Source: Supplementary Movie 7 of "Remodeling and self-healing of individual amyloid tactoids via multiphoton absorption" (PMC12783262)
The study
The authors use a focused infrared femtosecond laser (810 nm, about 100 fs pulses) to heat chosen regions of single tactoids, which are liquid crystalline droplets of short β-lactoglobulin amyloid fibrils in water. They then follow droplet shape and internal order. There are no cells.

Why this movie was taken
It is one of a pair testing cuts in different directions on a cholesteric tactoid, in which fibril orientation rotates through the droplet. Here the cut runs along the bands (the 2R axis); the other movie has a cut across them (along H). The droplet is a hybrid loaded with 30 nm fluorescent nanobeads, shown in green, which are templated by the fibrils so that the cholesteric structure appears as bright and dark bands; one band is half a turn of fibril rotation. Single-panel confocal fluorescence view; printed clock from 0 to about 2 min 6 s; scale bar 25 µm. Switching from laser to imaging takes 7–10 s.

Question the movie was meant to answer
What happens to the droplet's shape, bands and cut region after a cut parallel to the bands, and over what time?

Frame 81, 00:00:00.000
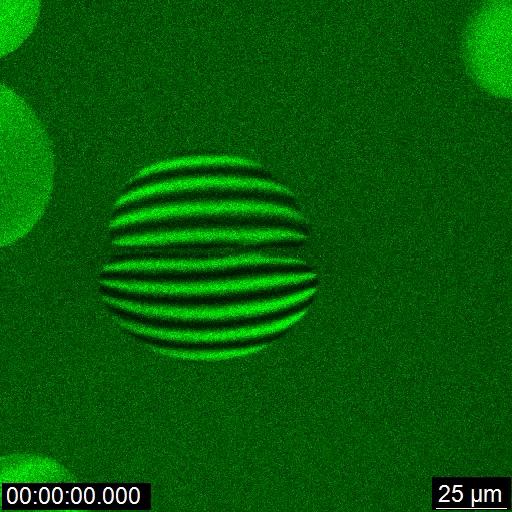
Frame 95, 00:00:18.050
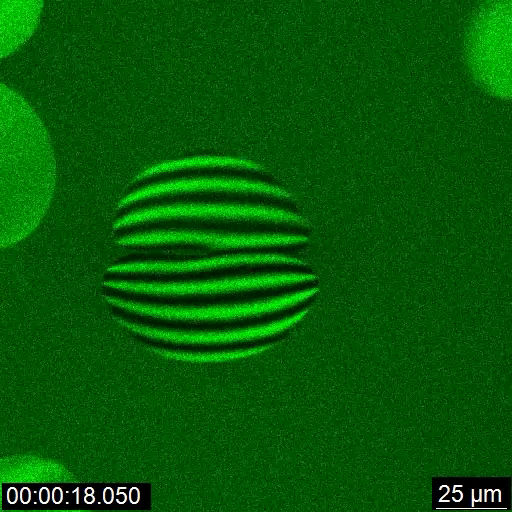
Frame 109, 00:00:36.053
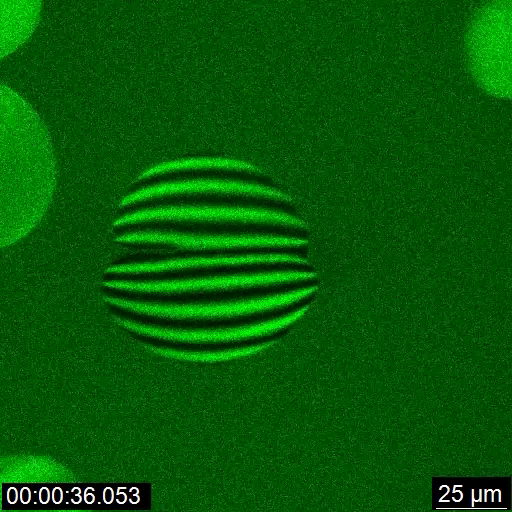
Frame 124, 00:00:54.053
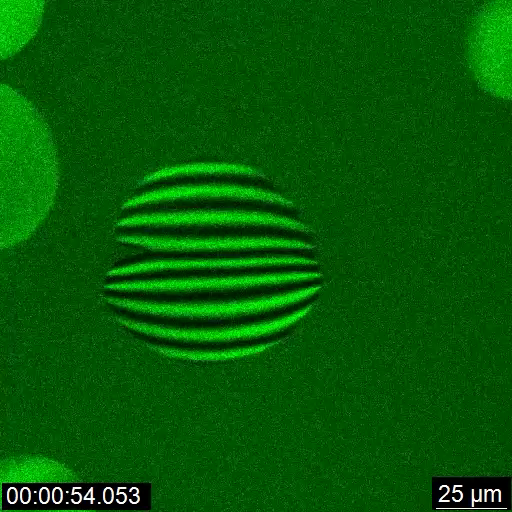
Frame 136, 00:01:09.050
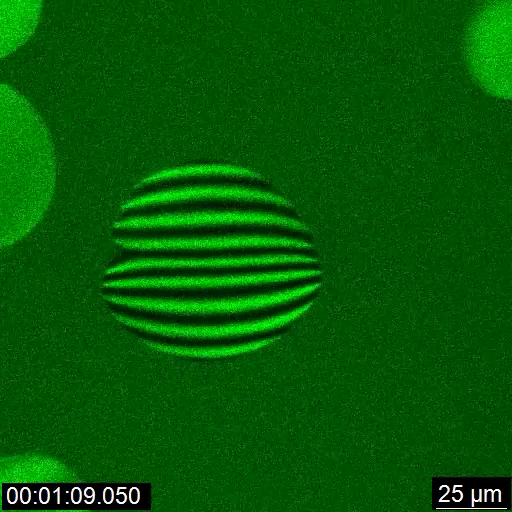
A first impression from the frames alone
The tightest layer is passed from the cut seam to the intact layer next to it. Seen: just after joining, the cut layer is the thinnest (about 6.5-7 µm). The uncut layer between the fifth and sixth bands starts near 8 µm, then narrows through the movie to about 6 µm, and is the tightest at the end, while the seam appears to recover part of its spacing by about 2 min. These are rough mid-droplet estimates. Inference: compression left by the healed cut may be moving across layers into the widest part of the droplet, or the equator of a flattened cholesteric droplet may be naturally compressed because bands converge there at the edges. The notes treat the central layers as one strained group and do not explain why an uncut layer ends up tighter than the cut one.

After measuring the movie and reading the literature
Tightest stripe shifts beside a healing cut
In one striped liquid crystal droplet made of protein fibrils, after a cut along the stripes healed, the narrowest spacing shifted within about a minute from the cut layer to the intact layer next to it and stayed there until the recording ended, for a cause that is not established.

This finding rests on one droplet, one cut and one optical plane. No other movie opened repeats this kind of cut (0 of 5), and the one simple test of passive strain transfer went against it.

A cholesteric tactoid is a stack of layers, each half a turn of fibril rotation. It was cut between its fourth and fifth bright bands and zipped shut. What was seen is real: the seam narrows to about 6.6 µm at 42 s and then widens to 7.3 µm by 126 s, while the uncut layer 5-6 falls from 8.5 µm, equals the seam at 54 s, reaches 6.3-6.4 µm near 84 s and ends at 6.55 µm. In 6 of 6 columns layer 5-6 is the tighter of the two at the end and reaches its minimum later. The seam's own minimum was nearly as low, however, and both layers are widening by the end. The whole stack shortens by 12%.

Is a tight waist simply the resting state? Probably not. Fig. 4h shows this droplet before the cut, with layer 5-6 at about 7.3-8.0 µm and not the tightest. These are hand readings with an error of about 0.5-0.7 µm, judged against the 134 s panel. Read the same way, the interval across band 5 narrowed from 7.8 to 6.5 µm, but that across band 6 did not (7.2 to 7.4). Movie 8, which the text says is the same droplet, ends with no tight centre, though in a different shape and after a different cut.

Was the compression passed on? The lag fits, and on the lower side layers swell later with distance. But equalising spacings cannot thin a layer that is already no wider than both neighbours: diffusion predicts 6.74 µm at 84 s where 6.31 was measured. The upper side shows no clear order, and its layer beside the seam never became tight. The 5-6 minimum falls near closure of the left notch, so squeezing during rounding-up of the droplet is my preferred cause, but it is inference and untested.

The paper gives closing time, 2R and H for this cut and a shrink-then-expand mean half pitch for another cut. Supplementary Figs. 21, 23 and 24 were read as captions only. Related opened papers link whole-droplet deformation or relaxation to structure. What remains new is small: in one droplet the tightest spacing shifted from the cut layer to its intact neighbour, and layers were still uneven when the outline looked healed.

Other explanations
1. Resting tightness of the waist in a flattened cholesteric droplet: about 15%. Against: before the cut 5-6 is not the tightest mid-droplet in either hand reading; Movie 8 ends with central layers of about 7.0-7.5 µm, as wide as or wider than the rest; an uncut POM droplet is even at about 6.5-6.9 µm (Supplementary Table 2). For: bands converge at the side edges before the cut; the reading error is 0.5-0.7 µm; Movie 8 ends in a differently shaped droplet, and that it is the same droplet rests on the paper's text, so it is not a strict control.

2. Passive diffusion of strain from the seam: about 15% as the sole cause. For: outward lag on the lower side. Against: from 54 s 5-6 is no wider than either neighbour yet thins by about 0.4 µm; a one-parameter fit predicts 6.74 µm at 84 s against 6.31 observed, and also underpredicts the seam (6.75 against 7.09).

3. Uniform flattening: about 8%. For: the stack shrinks 12%. Against: relative shares change in opposite directions.

4. Heat-swollen layers returning to rest: about 7%. Explains the fall from 8.5 to about 7.3-8; does not explain 6.4, unless the hand-read pre-cut value is too high.

5. Artefact or unseen out-of-plane healing: about 5%. Same order in 6 of 6 columns, but only one plane was imaged.

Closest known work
Nearest: PMC12783262 (source, opened). Same: during healing, mean half pitch shrinks and then expands (Fig. 4g), and neighbouring layers can have unequal half pitch (Fig. 5). Left as new: only that, in one droplet, the tightest spacing moves from the cut layer to the uncut one beside it.
PMC7591495 (opened, passages): extending amyloid cholesteric tactoids narrows the pitch with band number nearly constant. Differs: whole-droplet and flow-driven.
PMC9120485 (opened, passages): shape and structural relaxation of amyloid tactoids. Differs: no cut and, in the passages read, no layer-by-layer spacing.
PMC4857480 and PMC7493995: not opened, openings only; overlap not checked.
Five of ten searches were run; no title or opening described this.

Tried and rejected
Passive diffusion alone: failed for layers 5-6 and 4-5. A permanent tight waist: disfavoured, not excluded. Thickness times width squared for 5-6 falls from about 45k to 31-33k µm³, but assumes axisymmetry in a single plane, so it is not used. Movie 9 keeps narrow spacings at the lasered sites, but new bands make it an unsuitable control. Seam timing before about 30 s is not used. A symmetric, outward-travelling wave was dropped because the upper side does not show it.

